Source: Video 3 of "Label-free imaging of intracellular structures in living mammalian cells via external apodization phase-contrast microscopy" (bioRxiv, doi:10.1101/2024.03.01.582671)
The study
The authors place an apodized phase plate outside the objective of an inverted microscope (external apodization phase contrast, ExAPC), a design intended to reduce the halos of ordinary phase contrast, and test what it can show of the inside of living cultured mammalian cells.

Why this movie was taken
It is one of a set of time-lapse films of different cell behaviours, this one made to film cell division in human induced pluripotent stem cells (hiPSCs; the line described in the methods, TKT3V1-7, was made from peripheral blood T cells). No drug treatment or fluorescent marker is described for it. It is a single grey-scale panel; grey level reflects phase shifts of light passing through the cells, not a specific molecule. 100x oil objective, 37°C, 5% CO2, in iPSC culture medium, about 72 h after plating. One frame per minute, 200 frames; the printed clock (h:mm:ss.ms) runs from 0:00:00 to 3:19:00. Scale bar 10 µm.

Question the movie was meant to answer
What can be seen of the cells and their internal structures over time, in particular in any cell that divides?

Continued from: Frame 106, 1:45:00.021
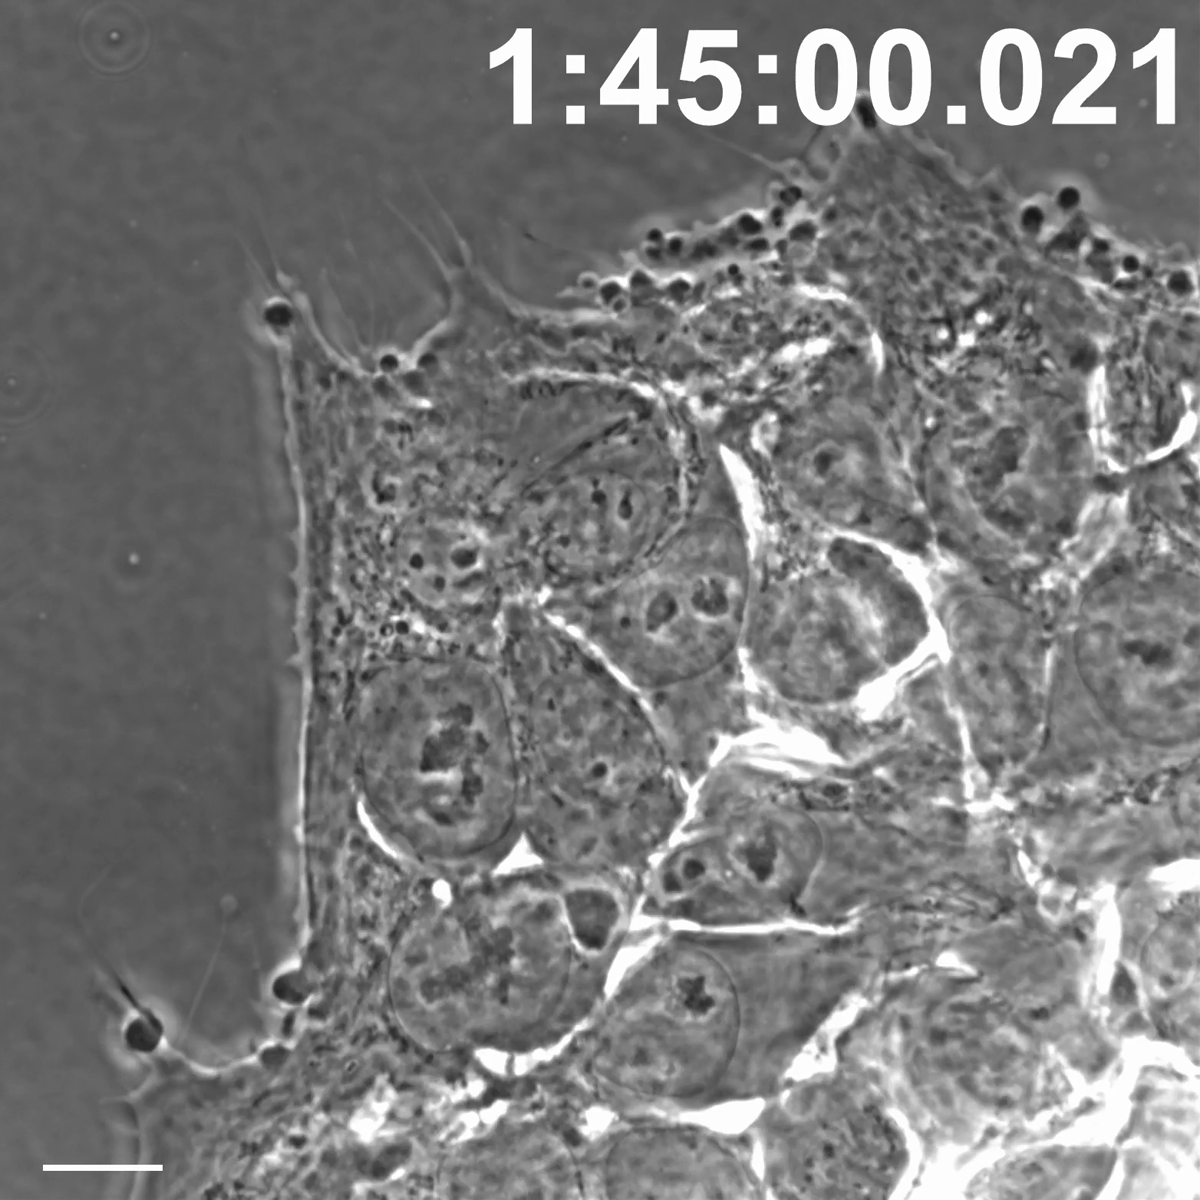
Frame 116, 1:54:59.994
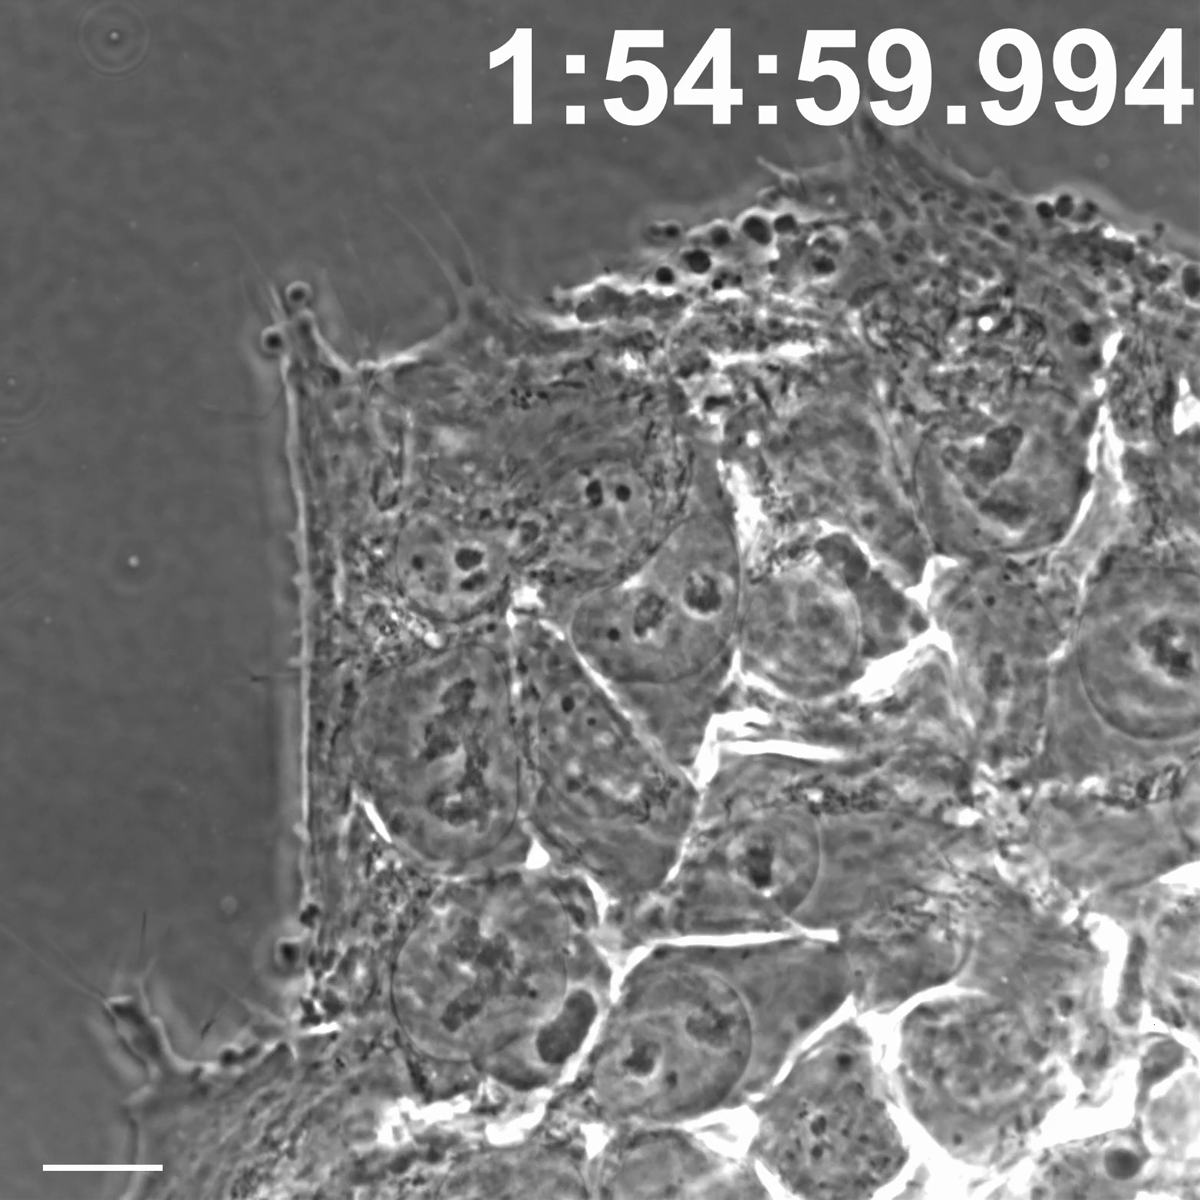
The most mobile structure is a soft body being pushed along the contact below the first daughters. The dense body between the neighbours is pinched into an hourglass by 1:48–1:50, then becomes a broad oval beside the lower neighbour's nucleus by 1:53, roughly 9 µm away. It probably squeezed through a constriction under actomyosin tension. Loss of most of its bright rim could mean it was engulfed or slipped beneath that cell. A mobile protrusion is also possible, so "fragment" was too firm.

The second division follows the first into interphase: its visible daughter, at the lower border, shows several distinct dense spots by 1:48–1:51, about 17–20 minutes after its furrow, probably new nucleoli. In the first pair, the upper daughter keeps two rounded, nucleolus-bearing zones, still well apart, now favouring two nuclei over one lobed nucleus, though a link out of focus remains possible. The lower wedge still has only small, changeable dense spots; neither its nuclear envelope nor abscission is clear.

Blebs along the upper border enlarge and regroup. Those at the upper-left corner vanish by 1:47, then return, while the lower-left blebs give way to spiky protrusions, so edge cells alternate between blebbing and extending processes.

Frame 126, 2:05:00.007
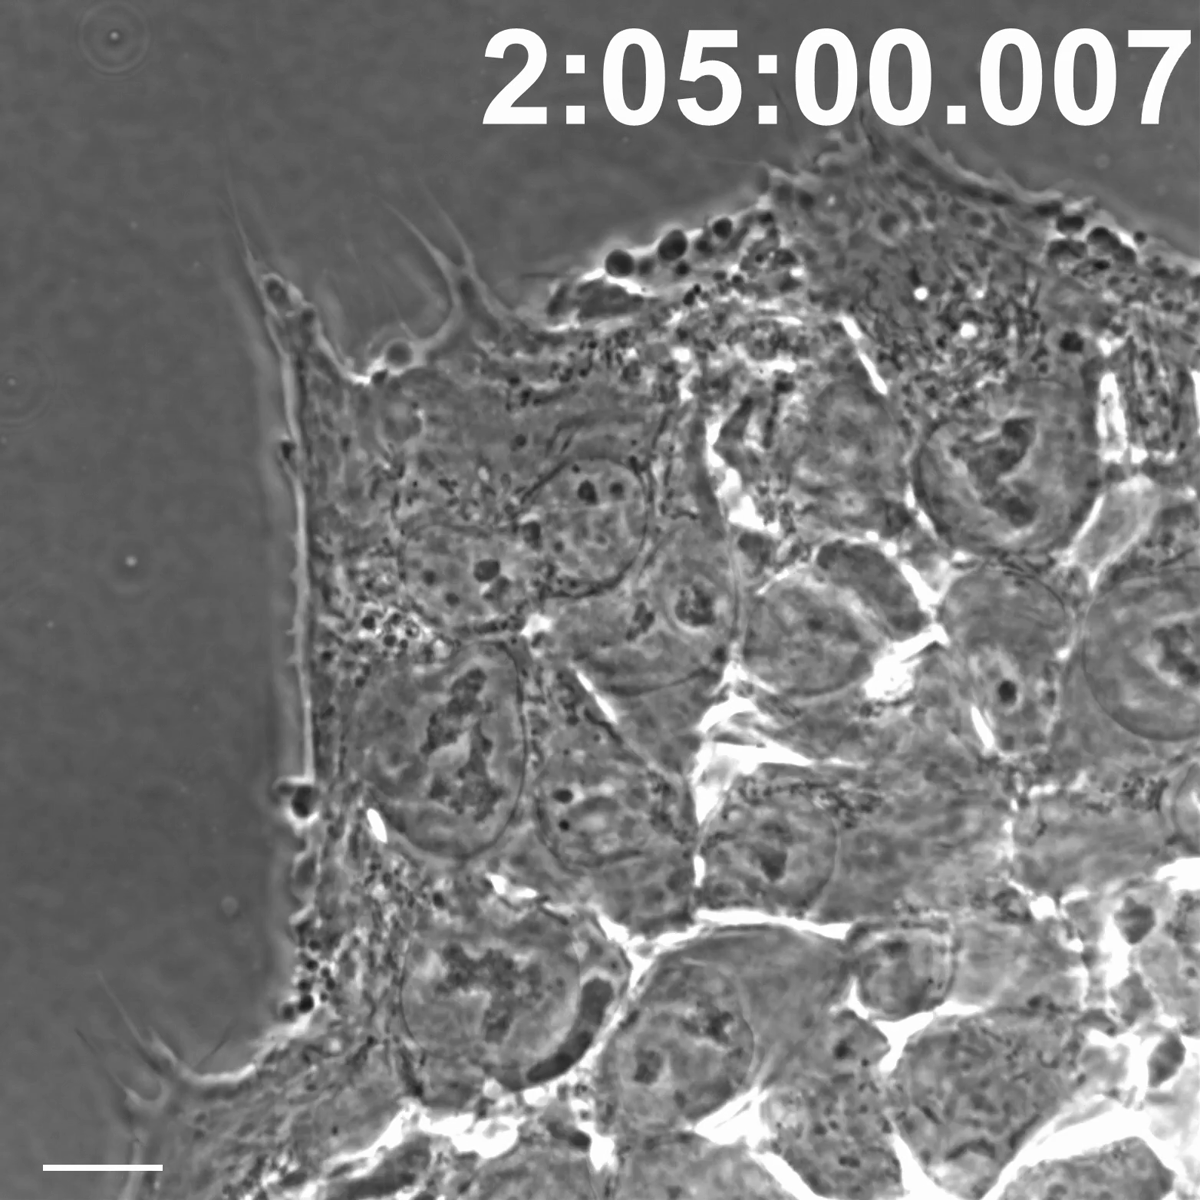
Both daughters are rebuilding their interphase nuclei, and the lower one finally shows it clearly. By about 2:02 a rounded, envelope-like outline surrounds its two compact nucleoli, probably as the nucleus resumes import, swells and its chromatin decondenses, although cell flattening or focus may help reveal it. In the upper daughter, the two nucleolus-bearing zones enlarge slightly and draw together until their outlines nearly touch. Each has its own curved border, which favours two closely packed nuclei, but a joined, lobed nucleus remains possible. Abscission is still not resolved.

The soft body beside the lower neighbour's nucleus elongates from about 2:00 and becomes a crescent by 2:02, moulded between the nucleus and the cell contact. It is evidently very deformable, but still not visibly digested.

Deeper in, a nucleolus becomes compact and distinct while smooth cytoplasm replaces threads in a neighbouring cell, perhaps through spreading or refocusing. A large bleb on the upper border lasts only a few minutes; the upper-left corner swaps its blebs for a long, thin process.

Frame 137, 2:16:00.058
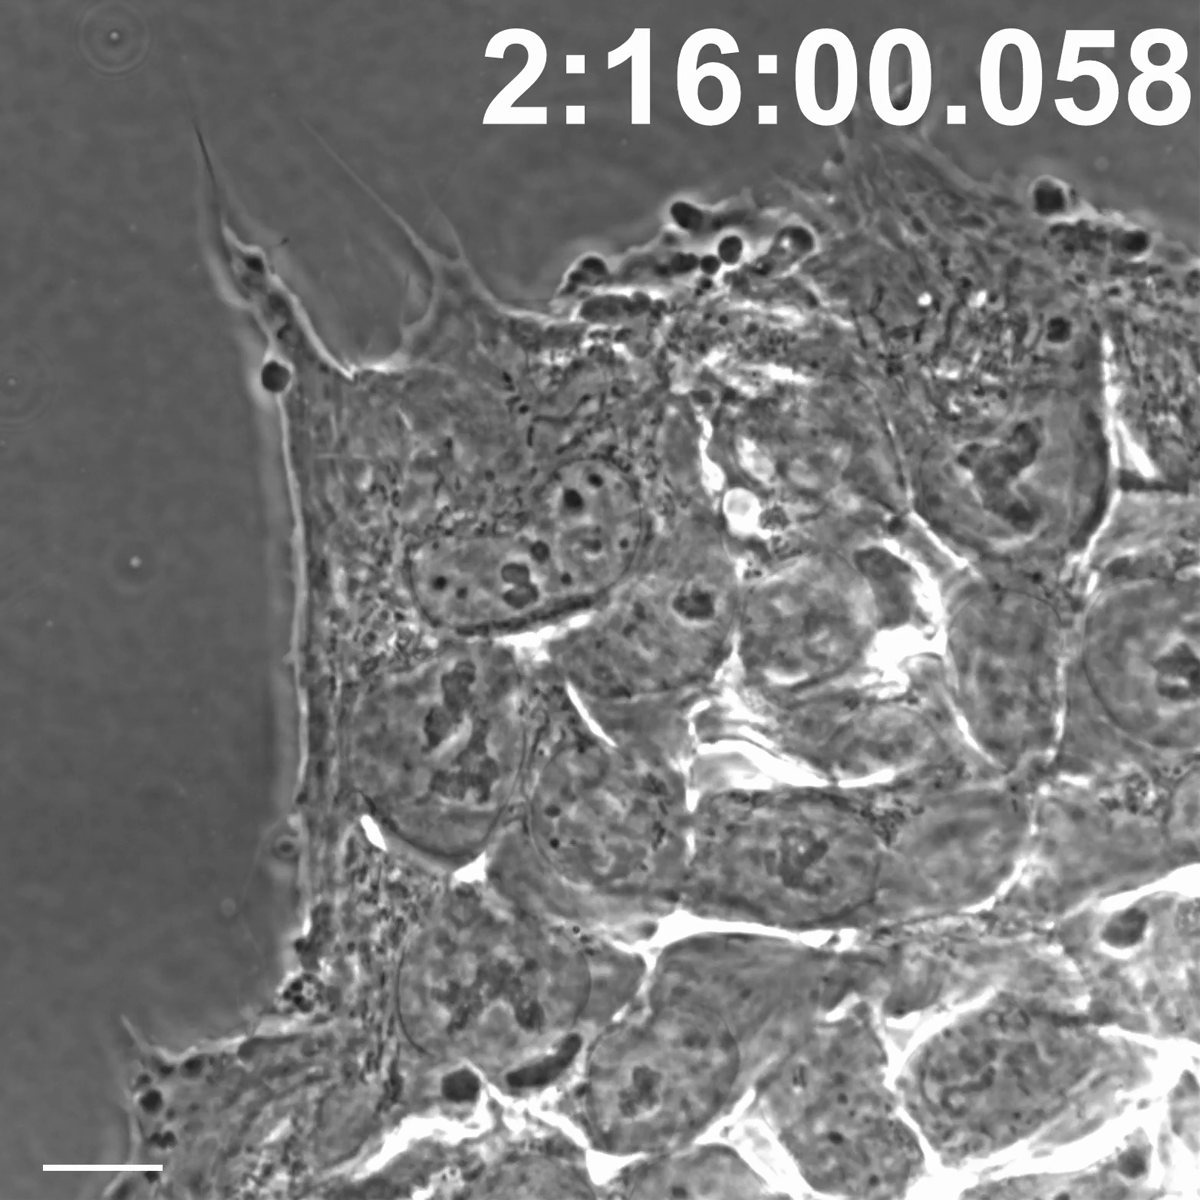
The first daughters continue to mature while a third cell appears to enter mitosis. Deep in the colony, beside the second division's visible daughter, a large nuclear zone without clear nucleoli turns coarse, and by 2:16 it holds dark curved rods like the border cell's condensed chromosomes. This suggests prophase, though mitochondria lying over the nucleus could add threads.

In the upper daughter, the two zones meet by about 2:07, and by 2:16 they share an almost continuous, bean-shaped outline with a notch. This shifts me back toward one lobed nucleus, though two nuclei pressed together remain possible. Dense bodies in the lower-left lobe cluster, as if coalescing. The lower daughter's nucleus looks rounder, but its two compact nucleoli fade, perhaps through focus or rotation. A bright cleft lengthens along the upper daughter's lower border; abscission is still unproven.

The soft crescent slides along the contact, and at about 2:08 a second dense body appears just beyond its tail, then swells to 2:12 while the crescent thins. Material probably passes through a narrow, unseen neck, or a piece pinches off.

Blebs burst at the lower-left corner around 2:13–2:14 and mostly subside within two or three minutes, while the upper-left process lengthens.

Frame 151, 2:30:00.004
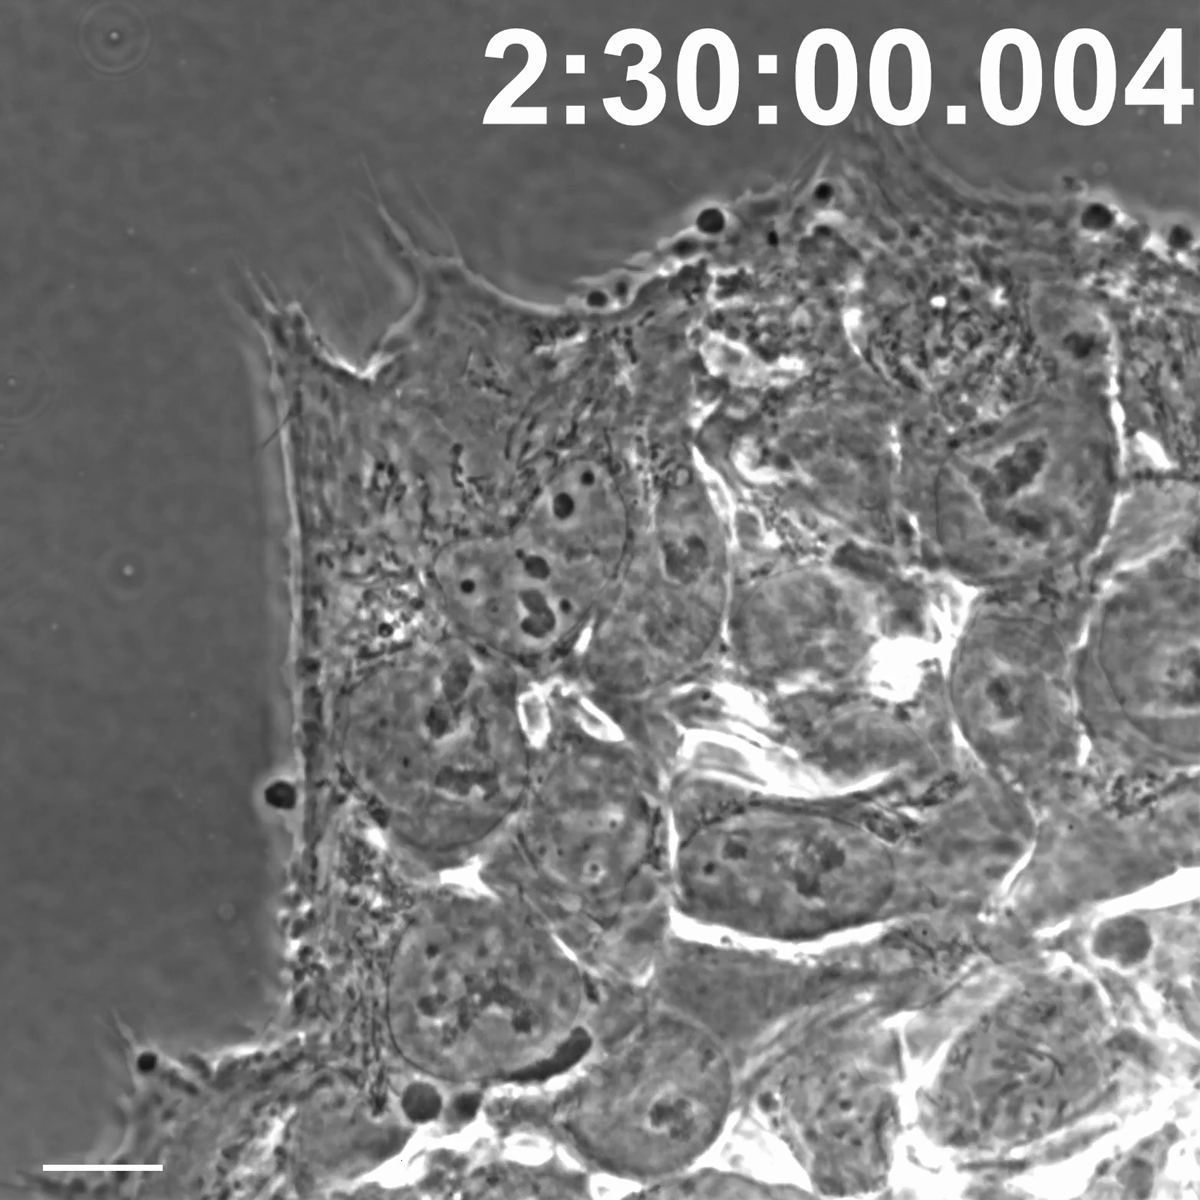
The deep cell is now probably in mitosis. From about 2:20 its interior carries thick dark rods and curls, with no nucleolus, and the whole profile becomes a broad, bright-rimmed oval, as the border cell did in prometaphase. Thinner, longer threads among the rods by 2:30 are probably mitochondria, and I cannot place a metaphase plate.

The first division's upper daughter is consolidating its nucleus. By about 2:25 its two lobes turn to a steeper alignment, and by 2:30 one notched outline encloses several sharp nucleoli, with no boundary visible between lobes. This favours a single lobed nucleus, perhaps rounding as it expands. The lower daughter's compact nucleoli reappear, then fade again, so focus or rotation explains this better than nucleolar loss.

The cleft beneath the upper daughter closes from about 2:21, leaving two bright-rimmed pockets by 2:28. The cells have not simply pulled apart there, and abscission remains unproven. The right neighbour stretches toward the free edge.

The soft crescent lengthens again. The upper-left process retracts by about 2:18, and upper-border blebs thin out.

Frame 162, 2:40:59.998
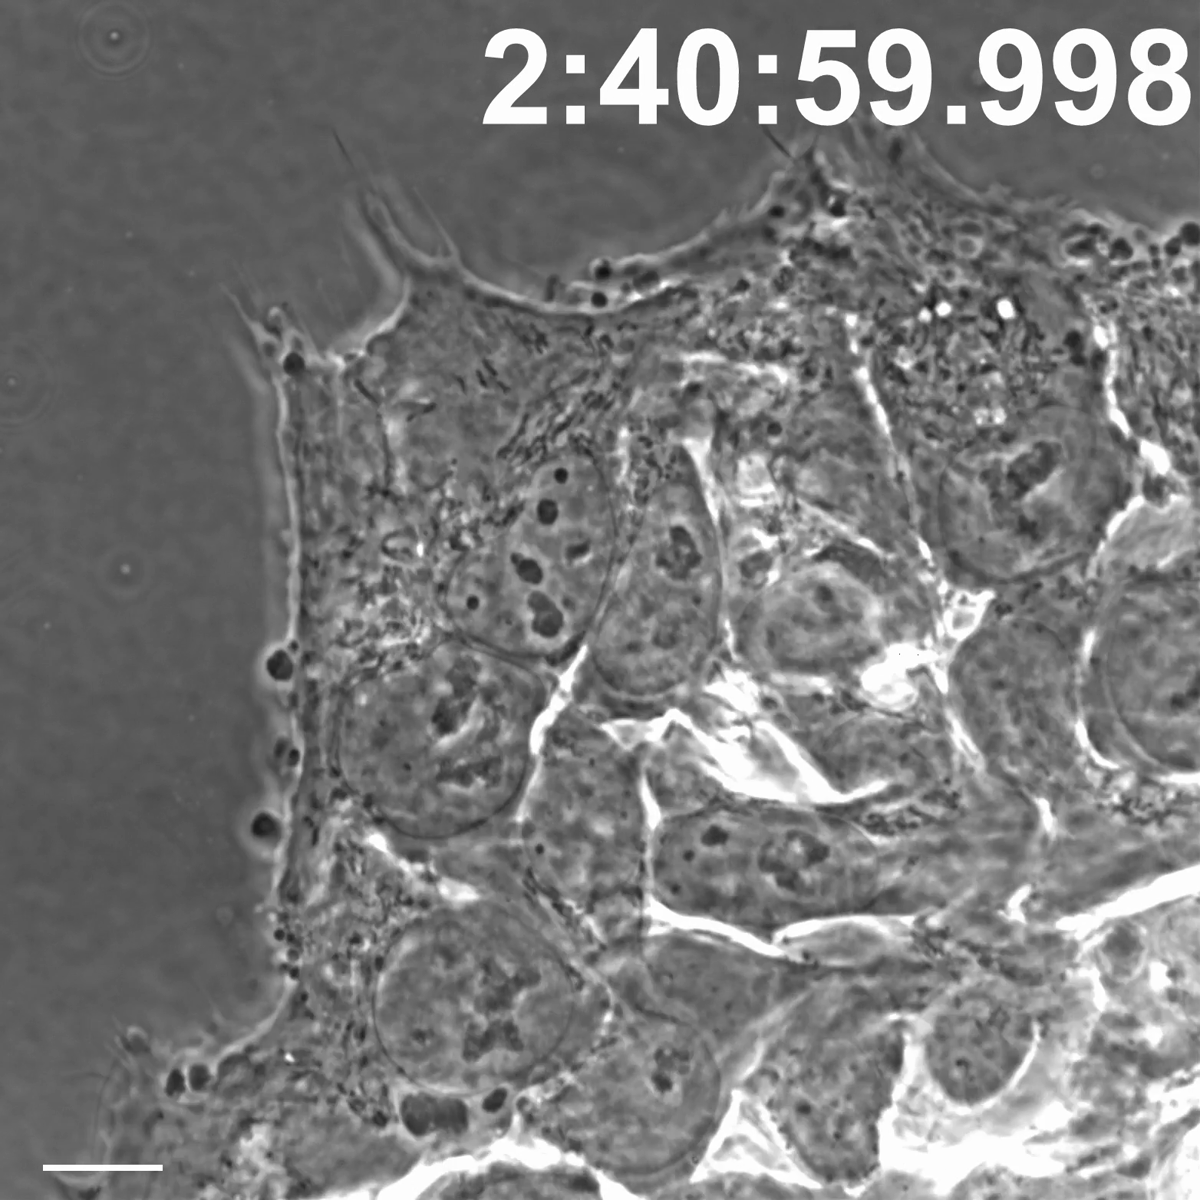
The deep mitotic cell probably divides. Until about 2:38 it is one broad, rounded profile, 13–14 µm across and full of rods and threads; at 2:39–2:40 a seam appears inside it, and by 2:41 a speckled oval about 9 µm across has a steep curved edge along that line. A pale gap opens beyond the edge, and a mottled body lies on its far side, the likeliest sister. The speed and the preceding rods fit cytokinesis, but I see neither separating chromosome sets nor a clear furrow or bridge, so a sudden retraction or change of focus remains possible.

The bright pockets below the first division's upper daughter join into a continuous branched cleft by 2:36, so the contacts around the old bridge are loosening again; abscission is still unproven. Its nucleus stays in one smooth, shallowly notched outline with sharp nucleoli, supporting a single lobed nucleus. The right neighbour's elongated nucleus becomes clearly outlined beside it.

The soft crescent shrinks to a speck by about 2:36–2:39 as the body beyond its tail elongates, so its contents probably passed across. Blebs burst at the lower-left corner around 2:36–2:37, then mostly subside within minutes, as before.

